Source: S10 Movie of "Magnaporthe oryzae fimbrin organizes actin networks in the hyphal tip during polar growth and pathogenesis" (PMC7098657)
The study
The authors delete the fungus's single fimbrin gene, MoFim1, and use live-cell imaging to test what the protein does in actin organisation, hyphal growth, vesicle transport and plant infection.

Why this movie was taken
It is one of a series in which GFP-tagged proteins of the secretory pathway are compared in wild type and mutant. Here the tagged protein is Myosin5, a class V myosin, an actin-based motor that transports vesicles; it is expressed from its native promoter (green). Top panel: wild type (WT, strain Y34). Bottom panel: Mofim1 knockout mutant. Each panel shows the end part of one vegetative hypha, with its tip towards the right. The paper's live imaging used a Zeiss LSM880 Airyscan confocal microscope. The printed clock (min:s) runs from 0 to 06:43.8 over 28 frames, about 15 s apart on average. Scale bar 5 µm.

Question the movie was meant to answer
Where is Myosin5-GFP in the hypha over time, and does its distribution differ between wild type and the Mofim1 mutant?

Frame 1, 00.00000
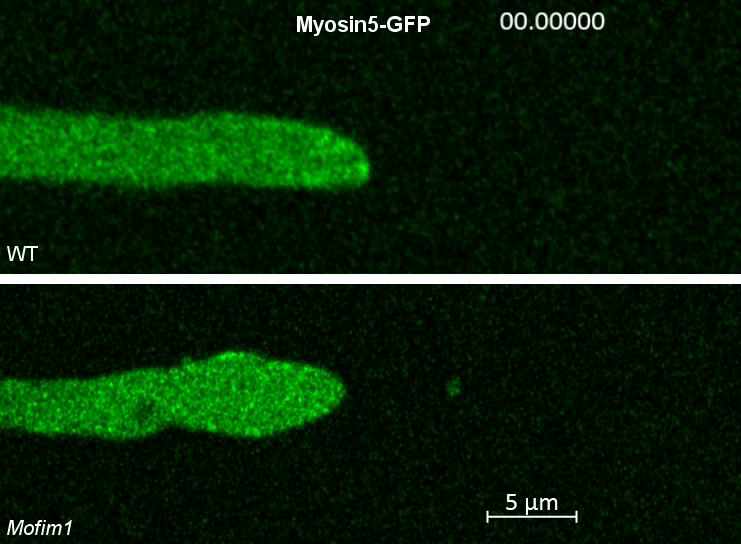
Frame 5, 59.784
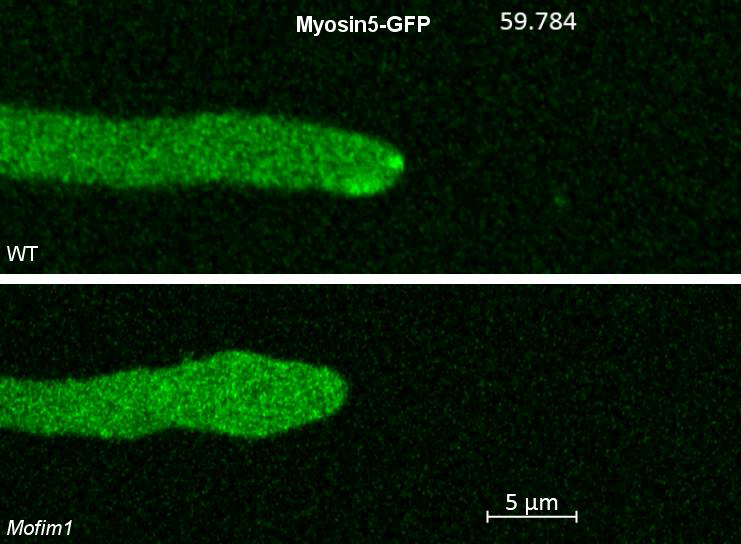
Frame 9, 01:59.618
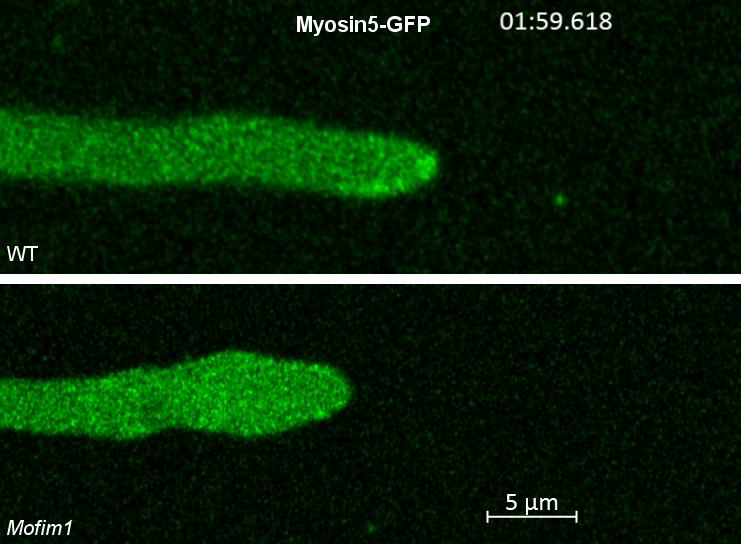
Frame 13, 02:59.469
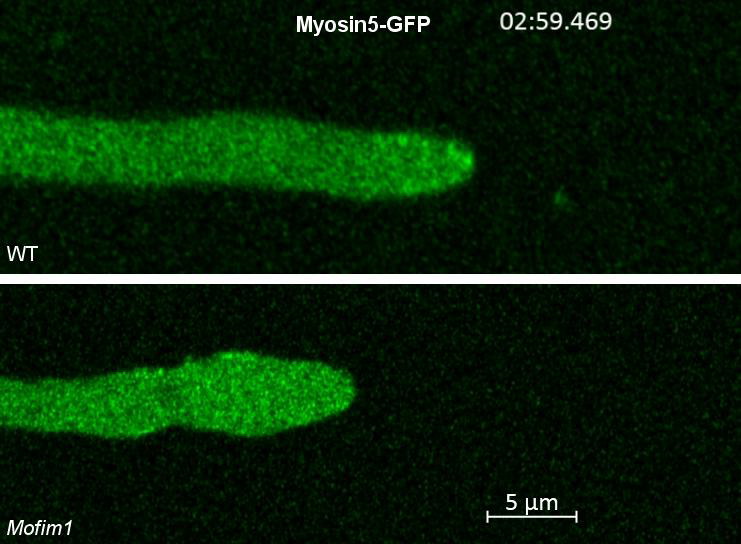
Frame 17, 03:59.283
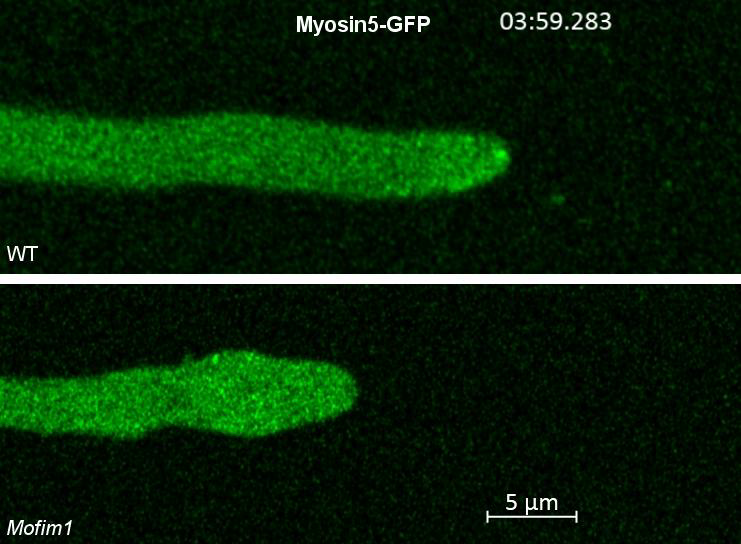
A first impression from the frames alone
The fimbrin mutant keeps abundant Myosin5 but builds no lasting apical pool, and still creeps forward. The wild-type apex carries a Myosin5 spot or crescent forward for about 13 µm. The mutant tip gains only about 1.1 µm and its motor stays dispersed. The slow mutant advance without a visible focus suggests that residual surface addition can use undetectably weak, unfocused or Myosin5-independent delivery. Reported apical actin loss in this mutant makes missing tracks plausible, but slow growth could itself remove the focus. This is one hypha per strain.

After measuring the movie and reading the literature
One fimbrin mutant tip creeps without Myosin5 spot
In the one filmed rice blast hypha lacking fimbrin, the vesicle motor Myosin5 never visibly gathered at the tip, yet the tip still crept forward by about 1 micrometre in nearly 7 minutes; the paper already reports the missing spot and the slow growth, and why the tip still creeps was not tested.

The tests that would explain this finding are missing: no movie shows wild type slowed to mutant speed, and none shows Myosin5 together with actin or vesicles in the mutant. What follows concerns one hypha per strain.

A hypha grows by delivering vesicles to its tip, where the motor Myosin5 normally gathers. In the movie, wild type advanced 13.2 µm and the mutant 1.12 µm by the movie's bar; Fig 8B's bars imply about 25% less for both. The creep is real: the mutant rear shifted at most 0.05 µm, the advance continued in all three thirds, and most new outline lies at the apex, which blunts. The wild-type tip held a Myosin5 focus in 28 of 28 frames. The mutant held none in 28, with apical contrast 0.96 against 1.71, and averaging recovered no hidden spot.

How faint a focus could be missed? Injecting the wild-type excess into mutant frames shows that 30% is detected in 25 of 28 frames, but 9%, the share expected if focus scales with speed, stays within background variation. Slow growth alone is therefore not excluded as the reason.

Other movies give mixed support. Two of five mutant hyphae (Snc1, Sep3) creep without enrichment; Exo84, Sec9 and Lifeact keep some. Lifeact stays bright while the tip stalls and is lowest while it still moves, so actin and speed do not match simply. Fig 7 shows mutants both with and without a Spitzenkörper, and S4 Fig shows mutant tip actin. 'The mutant builds no lasting pool' is thus too broad; this hypha shows none in 6.7 minutes.

The best explanation, at about 60%, is an intermittent apical actin array caught in a low phase, with residual unfocused secretion. S9 Fig shows that secretion is reduced, not abolished. The actin state and the delivery route are inferred; wall yielding is possible.

The paper already says Myosin5 gives no tip signal in the mutant, prints this pair, and reports about 0.1 µm/min growth after Spitzenkörper actin vanishes. Slow growth without a motor or vesicle focus is also established in Aspergillus and Candida. Only the numbers for this one hypha are new. The result is genuine but ordinary.

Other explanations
1. Slow growth itself shrinks the focus in proportion (about 35%; may act together with the main explanation). For: scaling WT excess by speed (1/11.6) predicts contrast 1.02, which lies inside the control-box spread 0.98-1.06 and is undetectable in most single frames. Exo84, the fastest mutant (0.67 µm/min), keeps 1.41; Snc1 and Sep3 (0.23, 0.11) have 0.96 and 1.04. Against: measured 0.963, SE 0.013, below prediction, but edge roll-off may bias it down; Sec9 keeps 1.24 at 0.15 µm/min, though it is a membrane SNARE. WT speed and contrast are uncorrelated within the hypha (r = 0.00) but speed spans only 1.8-2.1 µm/min, so this is uninformative. Not excluded.

2. Creep from turgor-driven wall yielding, not secretion (about 15%). For: apex blunts. Against: gain is mainly apical; no turgor or wall measurement.

3. Focus outside the optical plane (about 7%). For: single plane, blunt apex. Against: sharp outline and uniform averaged tip.

4. Cleaved or non-functional tag in the mutant (about 8%). For: nearly uniform signal. Against: weak cortical peaks, 36 cortex against 27 interior over 28 frames, 0.053 against 0.021 per µm² per frame. Untested here.

5. Drift or threshold artefact (<3%). Against: rear shifts at most 0.05 µm; steady gain in all three thirds.

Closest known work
Nearest: PMC7098657 (source; opened). Same strain, protein and movie; missing apical Myosin5 and slow growth without Spitzenkörper actin are both reported. What is left: only the numbers for this one hypha (contrast, creep rate, detection limit).
PMC3281053 (A. nidulans MyoE; opened): MyoE at the Spitzenkörper disperses with cytochalasin; myoE-null hyphae grow 2.59 against 3.49 µm³/min, wider and slower; SynA does not coalesce. Same principle; differs in removing the motor, and fungus.
PMC3237463 (A. nidulans MYOV; opened): polarized growth persists after MYOV depletion with kinesin support; a precedent for Myosin5-independent delivery.
PMC8546852 (C. albicans; opened): bni1 filaments extend slowly and wider without a vesicle cluster.
PMC10803693 (MoFim1-Pmk1; opened): no stable Spitzenkörper actin in Δmofim1; class V myosin not seen in passages read.
PMC7275032, PMC12704382: abstracts only.

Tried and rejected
Drift, bleaching, saturation, repeated frames: rejected. Hidden focus by averaging: none found. Different box depths and blurring: no change. Injection test: narrowed my claim, since a ~9% focus would be missed. WT speed-contrast correlation: r = 0.00, uninformative. Cortical spots as growth sites: strongest ones lie 5.6-5.8 µm behind the tip (frames 25, 28), not at the advancing apex. A single speed-focus rule across mutants: broken by Sec9 and by Lifeact late in S4. S4 arrows were masked; S4 ratios are approximate.

